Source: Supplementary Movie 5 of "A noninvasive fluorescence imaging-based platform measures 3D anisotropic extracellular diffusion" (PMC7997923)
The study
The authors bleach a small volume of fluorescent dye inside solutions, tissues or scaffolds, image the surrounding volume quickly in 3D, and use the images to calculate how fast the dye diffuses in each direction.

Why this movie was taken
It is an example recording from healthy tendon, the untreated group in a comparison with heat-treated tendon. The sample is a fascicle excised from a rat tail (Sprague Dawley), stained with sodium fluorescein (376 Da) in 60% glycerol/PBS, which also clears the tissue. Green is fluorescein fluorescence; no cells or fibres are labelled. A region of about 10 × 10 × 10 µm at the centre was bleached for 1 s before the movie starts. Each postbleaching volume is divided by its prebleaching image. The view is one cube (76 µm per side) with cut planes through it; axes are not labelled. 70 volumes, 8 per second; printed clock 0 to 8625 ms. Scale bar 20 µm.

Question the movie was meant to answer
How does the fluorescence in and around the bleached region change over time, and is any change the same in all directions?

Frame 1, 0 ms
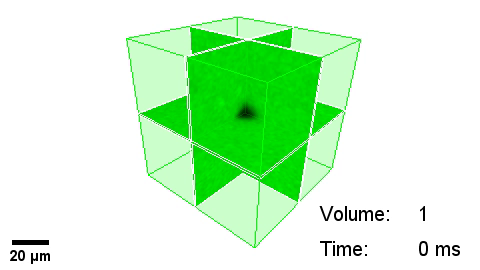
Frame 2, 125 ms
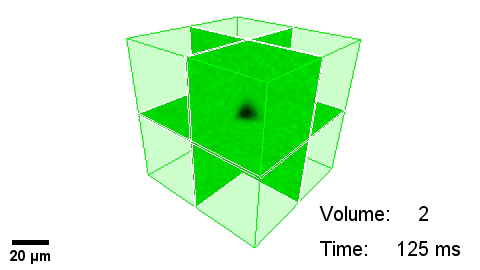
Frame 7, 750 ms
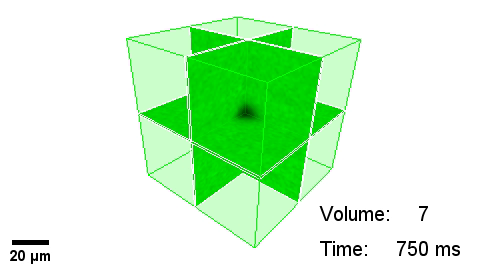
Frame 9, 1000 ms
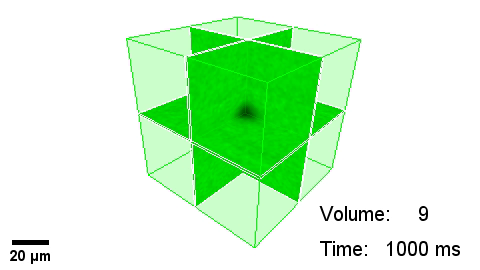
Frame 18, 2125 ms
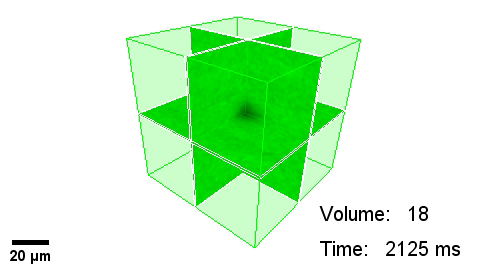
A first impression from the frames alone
Dye is slowed along every axis, including the fast one, so obstruction by parallel fibrils cannot explain most of the slowing. Seen: the core is still very dark at 1000 ms, about half depth at 2125 ms, and a remnant persists at 8625 ms. The notes' averaged rate (about 3 µm²/s) and roughly twofold anisotropy imply about 4 to 5 µm²/s along the fast axis and 2 to 2.5 across it. Both are far below the roughly 20 µm²/s guessed for 60% glycerol without tissue. Established theory: solute moving in fluid between parallel impermeable cylinders is barely hindered along them, and across them is slowed by about 1 plus the cylinder volume fraction. That caps the ratio near 2 until the cylinders almost touch. Twofold anisotropy is therefore about what dense parallel fibrils should give, not surprisingly weak as the summary suggested. The unexplained part is the several-fold slowing shared by all axes. Brief binding of fluorescein to matrix would slow all axes equally and leave the ratio unchanged. Glycerol-driven dehydration, or a fine proteoglycan mesh between fibrils, are alternatives. If this holds, the ratio reports fibre architecture and the absolute rate reports chemistry or hydration, and heating could change them independently.

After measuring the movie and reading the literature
Tendon slows dye even along its fibres
In the one healthy tendon movie and in the paper's plotted averages, a small dye moves about two to four times slower along the fibres than in the same fluid without tissue, and slower still across them, so going around straight solid fibrils cannot be the whole reason; what supplies the rest is untested.

What cannot be tested comes first: nothing in these files measures dye binding, dye uptake or tendon without glycerol, so the cause of the slowing stays inferred. There is one tendon movie; the repeat rests on the paper's plotted group of 27 measurements from 10 samples.

The slow recovery is real. The hole takes about 2.75 s to lose half its depth, close to fluorescein in 80% glycerol (2.9 s) and far longer than in 55% glycerol (0.6 s). The late remnant is not unusual; two slow control solutions keep a similar one. The rendered movie needs calibration: the same fit reads published 6.1 and 6.4 µm²/s as about 3.5 and makes isotropic solutions look anisotropic. The first reader's 3 µm²/s carries this bias. Calibrated, the fascicle gives about 8-9 along one horizontal axis and 3-3.6 along the others, mean about 5, in line with the paper's example curve. Its ratio varies between 2.0 and 3.9 with calibrator and time window, above the group's 1.47, so the movie is not typical.

The missing control exists in the paper. Free fluorescein in 60% glycerol moves at 34-35 µm²/s; healthy tendon averages 11.8 along fibres and about 8 across. That is nearly threefold slowing along, or about twofold if the paper's lower 2D value of 25 is used. The proposed refutation, free dye at only 4-5, fails.

Straight impermeable parallel fibrils would leave axial motion at free speed and give a ratio of one plus their volume fraction. They can match the group ratio but not the axial loss. That half of the interpretation stands. It does not follow that chemistry is responsible. A water-content rule with nothing fitted predicts 0.29, 0.52 and 0.72 of free speed for healthy, partly and fully denatured tendon, against 0.27, 0.40 and 0.63 measured; with volume fractions it fits worse. A one-constant binding fit does better than a one-constant crowding fit. Heating dilutes obstacles and binding sites together, so these data cannot choose. Reported water contents exceed the roughly 35% by mass possible in 60% glycerol, so they probably describe tissue without it, and dehydration stays open.

The paper plots both sides of the comparison without drawing it in the passages read; in review the authors call the probes inert without a binding measurement. Fluorescein in meniscus without glycerol is about fivefold below water, and a tendon MRI preprint uses the same cylinder relation. The slowing is ordinary for dense collagen; only the argument from published numbers is modestly new.

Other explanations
1. Rapid reversible binding to matrix: about 25%. For: binding fit to healthy tendon predicts 0.46 and 0.64 against 0.40 and 0.63, better than the one-constant crowding fit; slows all axes equally. Against: no direct test; authors told reviewers the probes are inert, without binding data. Swelling dilutes sites and obstacles together, so heating cannot separate them.
2. Glycerol dehydration or more viscous local fluid as main cause: about 20%. For: authors concede dehydration may alter diffusion. Against: viscosity alone would need about 73% glycerol along and 77% across and cannot make direction dependence; meniscus without glycerol is slowed about as much.
3. Parallel impermeable fibrils alone: below 5%, because of axial slowing; SHG coherency about 0.93 argues against large misalignment.
4. Display or fitting artefact: below 5% for the slowing (Fig 6a agrees); real for the notes' absolute rate and uncorrected ratios.
5. Fine proteoglycan mesh: not separable from crowding here.

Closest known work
Nearest opened: PMC11020779: fluorescein in porcine meniscus about 5-fold below water, attributed to steric hindrance by matrix; differs in tissue, no glycerol, no axial test. PMC13015558 (opened, a check, 2026 preprint): MRI simulation of tendon and ligament using the same relation (axial/radial = 1 + collagen volume fraction when aligned), insensitive to crimp; differs in being simulated water and not addressing lost axial speed. PMC7997923 (source, opened): holds both numbers without comparing them. Left as new: only the comparison of free and axial tendon diffusion, and its use against obstruction alone. PMC1479052, PMC2671030 and PMC3010316 are leads from reference lists that could not be opened; they may already contain this argument for other tissues. Searches: checks.

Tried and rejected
Raw movie D as absolute: rejected, controls under-read 1.8-2.5-fold. Raw axis ratios: rejected, isotropic controls look anisotropic by 1.8. Calibration itself is imperfect: the control holes start deeper (0.83, 0.86 against 0.71) and the two calibrators give different ratios. Total deficit as a mass check: not conserved in tendon or controls (rises, then falls), so display is nonlinear or the fit imperfect. Box-shaped bleach: mean 3.0 against 2.7, same axis order. First core region missed the hole and was replaced. Heating to separate binding from crowding: rejected, both predict the trend. Missing tests (uptake, competitor, glycerol-free tendon) cannot be run on these files.

